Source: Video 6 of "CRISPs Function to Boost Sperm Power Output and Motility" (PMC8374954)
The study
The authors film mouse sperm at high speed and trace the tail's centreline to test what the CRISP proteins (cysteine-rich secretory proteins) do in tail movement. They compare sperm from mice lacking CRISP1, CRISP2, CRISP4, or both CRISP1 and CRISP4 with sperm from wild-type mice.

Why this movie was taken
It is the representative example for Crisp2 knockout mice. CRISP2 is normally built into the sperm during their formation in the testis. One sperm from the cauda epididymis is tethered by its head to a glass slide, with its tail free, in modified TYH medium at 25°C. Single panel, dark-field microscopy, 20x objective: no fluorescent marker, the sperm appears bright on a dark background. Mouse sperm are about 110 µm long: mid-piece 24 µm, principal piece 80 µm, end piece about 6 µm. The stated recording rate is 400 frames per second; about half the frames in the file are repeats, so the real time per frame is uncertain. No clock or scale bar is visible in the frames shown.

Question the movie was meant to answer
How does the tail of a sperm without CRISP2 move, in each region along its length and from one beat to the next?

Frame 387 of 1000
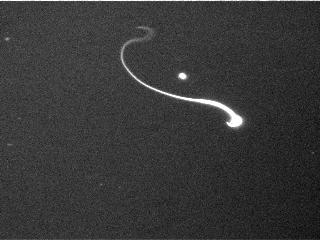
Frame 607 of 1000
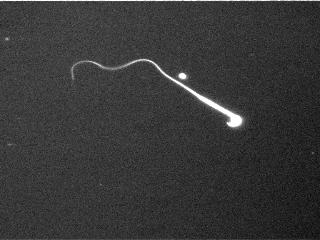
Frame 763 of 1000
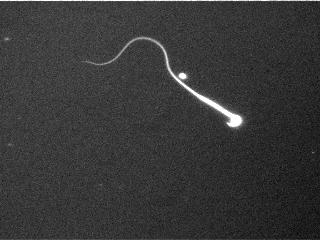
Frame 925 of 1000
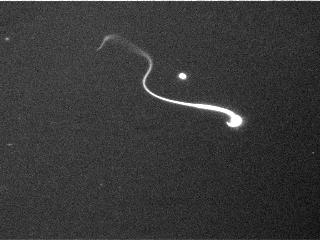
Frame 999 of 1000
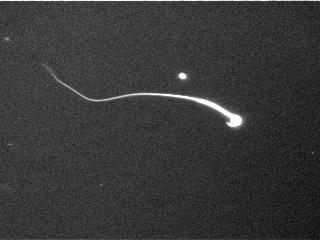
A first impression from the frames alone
The size of the mid-piece excursion seems to predict whether the distal wave stays whole or divides, with near two-beat alternation late in the movie. The notes describe division of the travelling bend as non-obligatory but give no predictor. In the kymograph through the mid-piece, tall rounded peaks near frames 198, 415, 497, 727 and 875 accompany a single large anti-hook C (sheets at 200, 400, 485, 713, 856). Lower or flat-topped peaks near 575, 645 and 805 accompany divided bends (542-571, 628, 799). From about 635 to 960 the order is roughly divided, whole, divided, whole, divided. Inference: a large proximal excursion may bend or slide the whole principal piece past its switching threshold together, while a small one leaves distal dyneins free to switch locally. Alternation would resemble period doubling in a nonlinear oscillator. Two weak points: frame 115 shows a C at a low plateau, and a C at 257 is followed by an extra bend. Only a few beats are available.

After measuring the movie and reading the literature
Mid-piece swing does not reliably predict tail bends
In one sperm, bigger swings near the head tended to go with fewer bends further down the tail, but the link depended on how it was measured, there was no beat-to-beat alternation, and the tail touched a fixed speck in a third of the frames.

Two tests the mechanism needs were not run: the same sperm with and without the speck in its path, and many more beats in more sperm. What follows is one knockout sperm with 12 main mid-piece peaks, and one sperm in each of five other movies.

The first reader saw that tall mid-piece excursions go with a single large distal C, and low ones with a divided wave, nearly alternating late on. I traced the whole tail in 500 frames. The tall and low peaks are real. In the stated interval all four tall peaks score as whole and two of three low peaks (639, 803) as divided; 575 scores as whole. Earlier, the tall peak at 197 does not fit. Peak height against number of bends gives rho -0.71 (n=7, p 0.07), and -0.57 (n=11, p 0.07) overall, falling to -0.56 and -0.37 with another window. Some swing measures reach -0.8 or more, but many were tried. Alternation is not found.

A speck fixed on the slide lies in the beat path. The tail is against it in 34% of frames, in 12 runs, and piles up on one side. Contact starts within 18 frames after 9 of 12 peaks. It is inferred, not shown, that this distorts the excursion. Peaks ending in contact still vary from 24.4 to 30.9 px. Bend starts are enriched in contact at s 20-60 px, but not clearly at 60-85 or 85-140 px, and that test does not allow for beat phase. Some divided bends form off contact.

Video 2, a Crisp2 wild-type sperm with no speck seen on the traced path, also makes 19 distal bends in 8 basal beats; Videos 1, 5, 7 and 8 are 1:1. So extra distal bends were seen in 2 of 6 sperm, one with and one without CRISP2. In Video 2 swing did not significantly predict the bend number, with only 7-8 beats. Negative correlations also occur in sperm that never divide.

The paper reports variable beat shapes and a stiff mid-piece in this knockout and plots them in Figure 3, the only figure opened. The text and legends read do not mention division, a predictor or the speck.

Verdict: the pattern is partly there in one sperm, the predictor is not robust, alternation is not supported, and the mechanism is untested and possibly confounded by contact. The two-to-one count is the part worth testing in more sperm.

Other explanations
1. Large excursion switches the whole principal piece together (the reader's idea). For: all 4 tall late peaks are whole; rho -0.7 to -0.87 with some measures. Against: -0.37 to -0.56 with another window; 575 and 197 do not fit; Video 2 gives -0.43 (p 0.34, n=7) and -0.13 (p 0.76, n=8), which is low power, not a refutation. Negative rho also occurs in sperm that never divide (Video 1 -0.60, -0.55; Video 5 -0.57 in one polarity, +0.33 in the other; Video 7 -0.43, -0.23; Video 8 -0.28, -0.13), so part may be waveform geometry. Direction of cause untested. Probability 0.15.

2. Period doubling or alternation. For: short 3,2,3,2 stretches. Against: a check, 31 and 37 lag-1 values. Few beats, so weak alternation is not excluded. Probability 0.04.

3. Division produced entirely by the speck. For: one-sided pile-up and some bend starts in contact. Against: points (b) to (e) above. Probability 0.15.

4. Intrinsic mismatch, slow or holding base and faster distal tail. For: Video 2. Against: seen in only 2 of 6 sperm; longer basal cycles carry more distal bends in Video 2 (rho 0.79, p 0.034) but not in Video 6 (-0.20, p 0.55). Probability 0.55 as main source.

5. Sampled line sets the peak height. Partly: r 0.83 with chord angle, 0.37-0.48 with tangent and bend. Not the main cause.

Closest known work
Nearest opened: PMC8374954 (source; Methods and most Results read). Same: cycle-to-cycle variability in Crisp2 knockout and a stiff mid-piece. Different: no division count, predictor or contact.
PMC8159377 (passages read): same tethering and tracing, Crisp2 wild type and knockout; "large variability in cycle times", no significant frequency difference. The passages read do not count distal against basal beats.
PMC8048621 (passages read): review; viscous load changes the beating mode. Different: not a point obstacle.
PMC5680276 (abstract only): tethered human sperm beat with a fundamental and second harmonic; a steady harmonic rather than extra distal bends.
PMC7616081 (abstract only): correlated, recurrent interbeat intervals in Chlamydomonas.
PMC10063217 (abstract only): curvature-regulated model of sperm waveform.
Left as possibly new: only the count of about two distal bends per mid-piece beat in 2 of 6 sperm.

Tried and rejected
Label "artefact" from the first version: withdrawn, because contact is seen but its effect on the beat is untested. The speck passing freely out of plane: unlikely, since the tail piles up on one side; blocking and sticking cannot be told apart. Alternation: not found. Trough depth as a better predictor: rho 0.72 with one window, 0.40 with the other, not claimed. First traces of Video 2 failed; a masked re-trace followed the tail in six checked frames but not its last part. Frequencies were not compared between movies because time per frame is uncertain. Not run: phase-matched null for contact, more Crisp2 sperm, Videos 3, 4 and 9-14.

